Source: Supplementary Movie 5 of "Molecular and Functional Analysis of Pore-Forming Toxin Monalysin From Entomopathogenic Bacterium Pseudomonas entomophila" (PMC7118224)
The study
The authors purify the toxin Monalysin from the insect-killing bacterium P. entomophila in its uncleaved form (pro-Monalysin), cleave it with trypsin, and examine its toxicity, its electrical behaviour in lipid membranes and its structure by high-speed atomic force microscopy (AFM).

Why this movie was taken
The AFM tip taps the sample and could itself disturb it, so pro-Monalysin without trypsin was imaged at four tapping strengths. There are no cells or fluorescent markers: these are purified protein molecules on a surface in liquid (probably mica in PBS; not stated for this movie). Colour shows height, 0–15 nm, dark low and bright high. The four panels differ in set-point ratio Asp/A0 (a lower ratio means harder tapping): (a) 0.95, (b) 0.70, (c) 0.60, (d) 0.50. Each panel is 200 × 200 nm (100 × 100 pixels), 0.33 s per frame; the clock in panel (a) runs from 0.00 to 66.33 s. Playback is 12 frames/s.

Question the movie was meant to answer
Does tapping force affect the appearance or height of pro-Monalysin over about a minute, and does any effect depend on the strength of the force?

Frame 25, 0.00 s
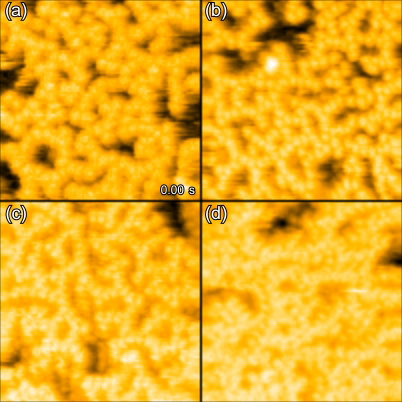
Pro-Monalysin, the uncleaved precursor of a β-barrel pore-forming toxin, covers the surface in a crowded layer. In infection, a protease cleaves the precursor. The mature toxin can then insert into host membranes and kill insect gut cells. Other work finds that Monalysin already forms assemblies of about 18 subunits in solution, before insertion (PMC3182943). With no trypsin, and apparently no membrane here, pore formation is not expected. The experiment instead tests the protein's mechanical resilience: whether repeated tapping squashes, displaces or breaks up the assemblies, and whether harder tapping does so more.

At the start the layer is nearly continuous under all four forces. With gentler tapping (a, b), it resolves into close-packed rounded units roughly 10 nm across, probably individual oligomers or parts of them; no central pore or subunit count is clear. Gaps take up almost a tenth of these two fields, and whether they reach bare substrate is not clear. Their ragged edges suggest loosely held molecules moving between scan lines, though poor tip tracking could look similar. One taller particle in (b) is probably an aggregate or a molecule on top of the layer. Under harder tapping (c, d), the surface looks higher and less sharply resolved, with gaps over only about 2% of the field. These differences already exist at time zero, so they may reflect packing, height offset or tip sharpness. Each panel is therefore best judged against its own start.

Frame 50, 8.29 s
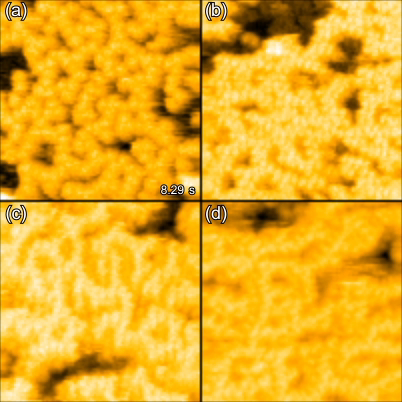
Pro-Monalysin is beginning to give way beside its gaps under all but the gentlest tapping. In (a), the same rounded units and gaps persist. In (b), the upper gap widens steadily after the first second and small openings form nearby. In (c), two small gaps low in the field join into one trench by about 4 s. In (d), the right-hand notch deepens and extends inward from about 3 s, so even this nearly gapless layer yields a little.

The tip probably nudges weakly held proteins sideways, and some may detach. Proteins at gap edges have fewer neighbours holding them, which makes them the likeliest to move. The loss does not yet follow force: (c) gains the most open area, about 1,000 nm², while (b) and (d) gain roughly 500–700 nm² each.

The crevices between units in (b) also close all over the field just before 1 s, leaving a flatter, finer-grained layer. The switch begins partway through a single scan, so a change in the tip or its feedback explains it better than every molecule shifting at once. The brightening of (b) and dimming of (d) may be height-offset shifts, so neither shows that the protein swelled or flattened.

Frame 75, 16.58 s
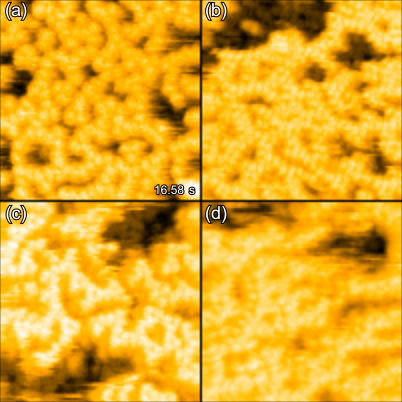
Pro-Monalysin molecules are exchanging places with the gaps, in the gently tapped layer as well as the moderately tapped one. In (b), the gap right of centre persists for about 10 s and then largely fills from one scan to the next, just after 16 s, while new ones open nearby and at lower right. In (a), most units hold their positions, but units beside gaps shift, so openings and refillings nearly balance and the open area stays constant. Molecules probably hop or are pushed into empty sites, or adsorb there from solution. In the study's companion recording of pro-Monalysin on mica, units also leave and re-bind, so exchange need not be caused by hard tapping.

In (c), the upper gap spreads inward and the lower trench widens to the edge of the field, with ragged margins and a partly filled floor. Open area roughly triples over this interval, so protein is being displaced faster than it resettles. In (d), the right-hand notch deepens and broadens further, although the top gap partly fills by the end. The earlier dimming in (d) has reversed, which argues against permanent flattening of the protein.

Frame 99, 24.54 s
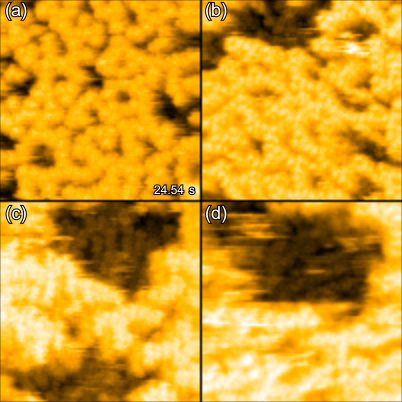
Hard tapping is now breaking the pro-Monalysin layer open. In (d), loss accelerates abruptly at about 17 s: the right-hand notch grows into a hole roughly 110 nm across, first downward and then toward the left, joining the depleted region above. Open area rises more than fivefold, from about 2,000 to 11,000 nm², and overtakes (c). The loss spreads from an existing edge rather than starting at many sites, which suggests that neighbours hold each other in place and that each lost molecule exposes the next. Streaks along the left margin fit proteins moving or detaching as the tip crosses.

In (c), the upper gap widens and cuts a wedge into the layer, while the lower trench shifts its outline and partly refills. Both holes have uneven, grainy floors, so some protein may remain there.

In (b), gaps still fill and reopen; in (a), nearly all units hold. The slow start in (d) was therefore a delay, not lasting resistance. Protein around the hole in (d) looks brighter, probably because levelling shifts as low area grows, so it shows neither swelling nor squashing.

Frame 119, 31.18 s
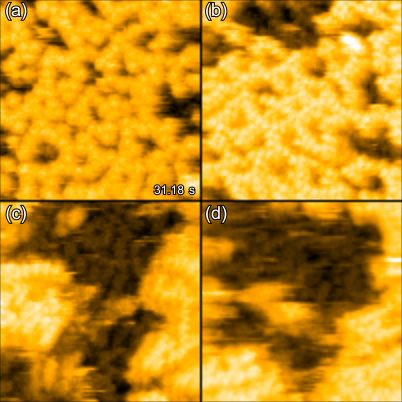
Hard tapping now removes pro-Monalysin in patches, mainly from the sides of existing holes. In (c), the upper hole and lower trench eat into the band between them from both sides and first break through at about 29 s. A ragged bridge of intermediate height then partly spans the opening again, as loosened protein probably lodges there, while the thick protein on either side largely holds. In (d), the main hole changes little at first. Protein to its lower left then gives way after about 28–29 s, and the loss spreads toward the bottom as a wedge.

The floor of (c) now resolves into rounded lumps with darker pits between them, strengthening the case that protein remains there. Monalysin assemblies contain about 18 subunits (PMC3182943), and other structural work describes them as two stacked nine-subunit discs, so tapping may be splitting them and leaving the lower disc; removal of whole oligomers from a second layer could look similar.

In (b), rounded units refill the left part of the upper gap while small gaps open at right, so exchange continues. In (a), only edge units shift, mostly around the right-hand gap.

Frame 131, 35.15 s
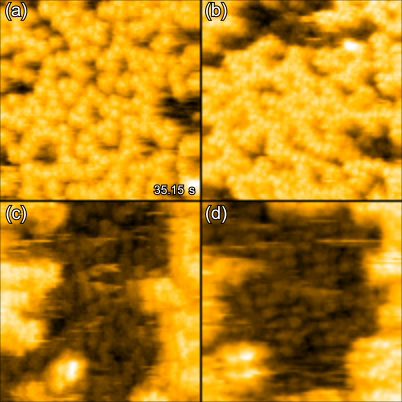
Pro-Monalysin is losing its upper level under hard tapping, exposing a packed lower level of protein. In (c), the weak bridge between the holes gives way within about a second, leaving one broad trench with an isolated tall clump, probably an aggregate or a remnant of the upper level. In (d), the protein separating the main hole from the wedge smears out and is mostly gone by about 34 s. The combined hole is now roughly 150 nm across, although a tongue of protein re-forms at its left edge.

Both floors resolve into rounded units spaced about 12–13 nm apart, so the damage I described at 24 s is mainly peeling of the top rather than clearing to bare substrate. The surface drops by about 8 nm where the top is lost, and the exposed units stand only about 3 nm above the pits between them. The trypsin-cleaved toxin stands about 4 nm above the surface in the study's companion recording, against roughly 10 nm for the intact layer here. That favours split double discs over a second layer of whole oligomers, but pits the tip cannot reach to the bottom would make the units look too short.

The walls of (c) briefly fragment, then look solid again, so a temporary tip change probably contributed. In (b), the right-hand gaps largely fill while the upper gap reshapes. In (a), the upper-left gap closes and most units stay put.

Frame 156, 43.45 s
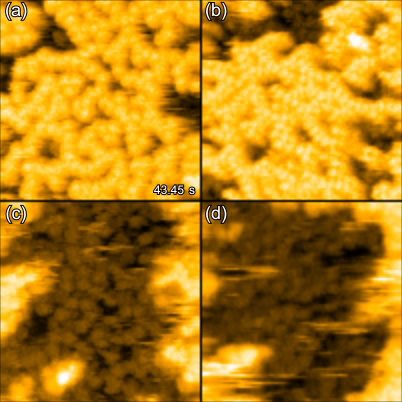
Under hard tapping, pro-Monalysin's upper level keeps retreating while the lower level largely holds, probably because contact with the substrate anchors it. In (d), the tongue at the left edge disappears within about 4 s, leaving a hole roughly 180 nm wide. Growth then slows: protein patches come and go along the right wall, and a small patch settles at upper left from about 41 s and stays. Displaced protein can thus lodge on the lower level again. The tall clump at lower left survives throughout.

In (c), the shelf projecting from the right wall goes by about 38 s, and the wall later turns ragged. The exposed floor changes from fine, tight packing to more distinct rounded units separated by pits, so lower-level proteins may be shifting or being lost, though a tip change could sharpen them similarly.

In (b), openings spread at right as others fill. In (a), the upper-left gap reopens within about a second and enlarges, so its earlier closure was temporary.

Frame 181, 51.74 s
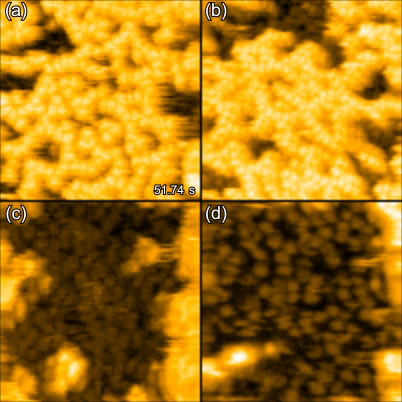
The lower level of pro-Monalysin now shows itself as separate particles, still held on the surface while hard tapping strips almost everything above. In (d), the smooth floor resolves at about 45 s into rounded units roughly 12–15 nm wide and about 13 nm apart, plausibly single oligomers or discs, with no visible pore. The change begins partway through one scan, and the tall clump narrows with it, so a sharper tip, perhaps one that shed protein, explains it better than a sudden change in the protein. The units then shift between frames, and an upper-right gap widens and partly refills, so they are anchored only loosely. The right wall recedes nearly to the field edge, partly by steady loss before 45 s and partly in the same scan as the sharpening, so that last step may be only apparent.

In (c), the right wall also retreats, but an island of taller protein settles beside it from about 49 s and stays. The floor loses definition as the clump broadens, as a blunting tip would produce. The texture change I noted at 43 s is therefore weak evidence of protein loss.

In (b), a channel extends down from the upper gap. In (a), gaps at the left reshape while most units hold.

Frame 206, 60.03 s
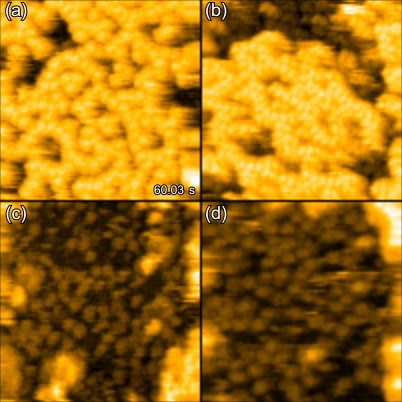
Hard tapping is now dislodging even the most resistant pro-Monalysin. In (d), the tall clump creeps inward until about 57 s. Near 58.7 s it is cut off along a scan line with a piece displaced to the left edge, and by 60 s only small lumps remain. Rounded units occupy its former site, so it probably sat on the lower level as a loosely attached aggregate. Those units look broader and closer-packed than at 52 s, more likely from tip blunting than from swelling.

In (c), the island I described as staying was temporary: it merges with the right wall by about 54 s, then most of that wall breaks into shifting fragments within 1–3 s. The floor sharpens into separate units at the same time, so a tip change probably contributes.

In (b), a channel at upper right partly refills, then opens after about 57 s to join the right-hand gap. Rounded units appear in the upper gap's floor, suggesting that moderate force exposes the same lower level, only more slowly. In (a), edge gaps reshape while the interior holds.

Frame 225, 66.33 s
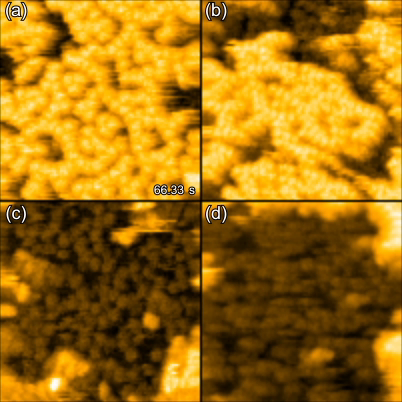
By the end, pro-Monalysin's survival follows tapping force. Open area is still about a tenth of the field in (a), as at the start, but has grown from 8% to 23% in (b), from 2% to about 82% in (c) and from 2% to about 92% in (d). The lower level exposed in (c) and (d) persists to the end, so its hold on the substrate probably outlasts the contacts keeping the upper level in place.

In (d), the lower-level proteins separate into crisp particles around 62–63 s, then blur together by 66 s while the protein along the margins looks broader. Such reversible change points to a tip that sharpens and blunts rather than to fusion, flattening or regrowth. In (c), most upper right-wall fragments disappear or shift by about 63 s, and a mobile clump lingers near the top; a small lump right of centre stays put. A clump at the left margin enlarges partway through one scan near 65 s, again probably a tip effect or protein carried by the tip.

In (b), the central raft holds while protein bridges part of the upper-right channel and a narrow trench opens at lower right. In (a), a left gap partly fills as the upper-left one lengthens. The top of the surviving layer in (a) and (b) stays within about 0.5 nm of its starting height, so tapping mainly displaces or peels assemblies; permanent compression is not shown.

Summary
Pro-Monalysin, the uncleaved toxin precursor, forms a crowded layer of rounded assemblies held by contacts with neighbours, with protein beneath and probably with the substrate. Repeated tapping tests which contacts fail first. At 0 s all four layers are nearly continuous. Under the gentlest force (a), most units hold to 66 s and only those beside gaps shift, so open area stays near 10%. Under moderate force (b), gaps open, refill and reshape; by 66 s they form channels around an intact raft and cover 23% of the field. Under harder force (c), separate gaps spread from the first seconds and first join across the field at about 29 s. Under the hardest (d), the layer largely holds until about 17 s, then a hole grows from its edges to nearly the whole field by 52 s. In both, a lower level of rounded units is exposed and persists to the end. Loss mostly spreads from existing gaps, so neighbours probably stabilise each other. The lower level's small height favours half of a stacked double disc over a second layer of whole oligomers, but does not prove it.

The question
Tapping force does affect the layer's appearance, and damage broadly increases with force. The order appears only with time: by 16.58 s (c) has lost the most, while (b) and (d) have lost similar small amounts. By 35.15 s (c) and (d) are broadly open, and by 66.33 s about 82% and 92% of their fields are open, while (a) is largely intact and (b) intermediate. Local height falls by about 8 nm where upper protein is lost. Compression of individual molecules is not shown: the surviving layer in (a) and (b) keeps its height to within about 0.5 nm, and levelling and tip changes alter brightness and sharpness. A companion recording of the trypsin-cleaved toxin at the same force as (c) stays mostly covered for 66 s, so the loss in (c) is not what this force does to every Monalysin layer. The answer is clear for (a) against (c) and (d), but partial overall: each force has one field, starting layers differ, and there is no untapped control.

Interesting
First, the exposed lower level consists of units roughly 10–15 nm wide that stand only about 3–4 nm high (c at 66.33 s, d at 51.74 s). The cleaved toxin in companion recordings is about 4 nm high, and trypsin leaves a similar low, packed layer. Tapping may therefore split stacked double discs at a weak interface, imitating by force what cleavage does. I am confident of two levels, moderately so of split discs. Height histograms of sparse particles, or tapping an interface-crosslinked mutant, would distinguish split discs from stacked oligomers.

Second, gaps refill in both (a) and (b), so protein exchanges with free sites. A companion recording also shows pro-Monalysin leaving and re-binding on mica. I am fairly confident of exchange, less so of its source: sideways movement, or adsorption from solution. Rinsing away free protein, and pausing the scan between images, would separate these and show whether the tip drives it.

Third, the hardest-tapped layer loses little at first, then opens from one edge, suggesting cooperative loss. Confidence is moderate, because packing differed at the start. Replicate fields with deliberately made gaps would test whether edge length sets the loss rate.

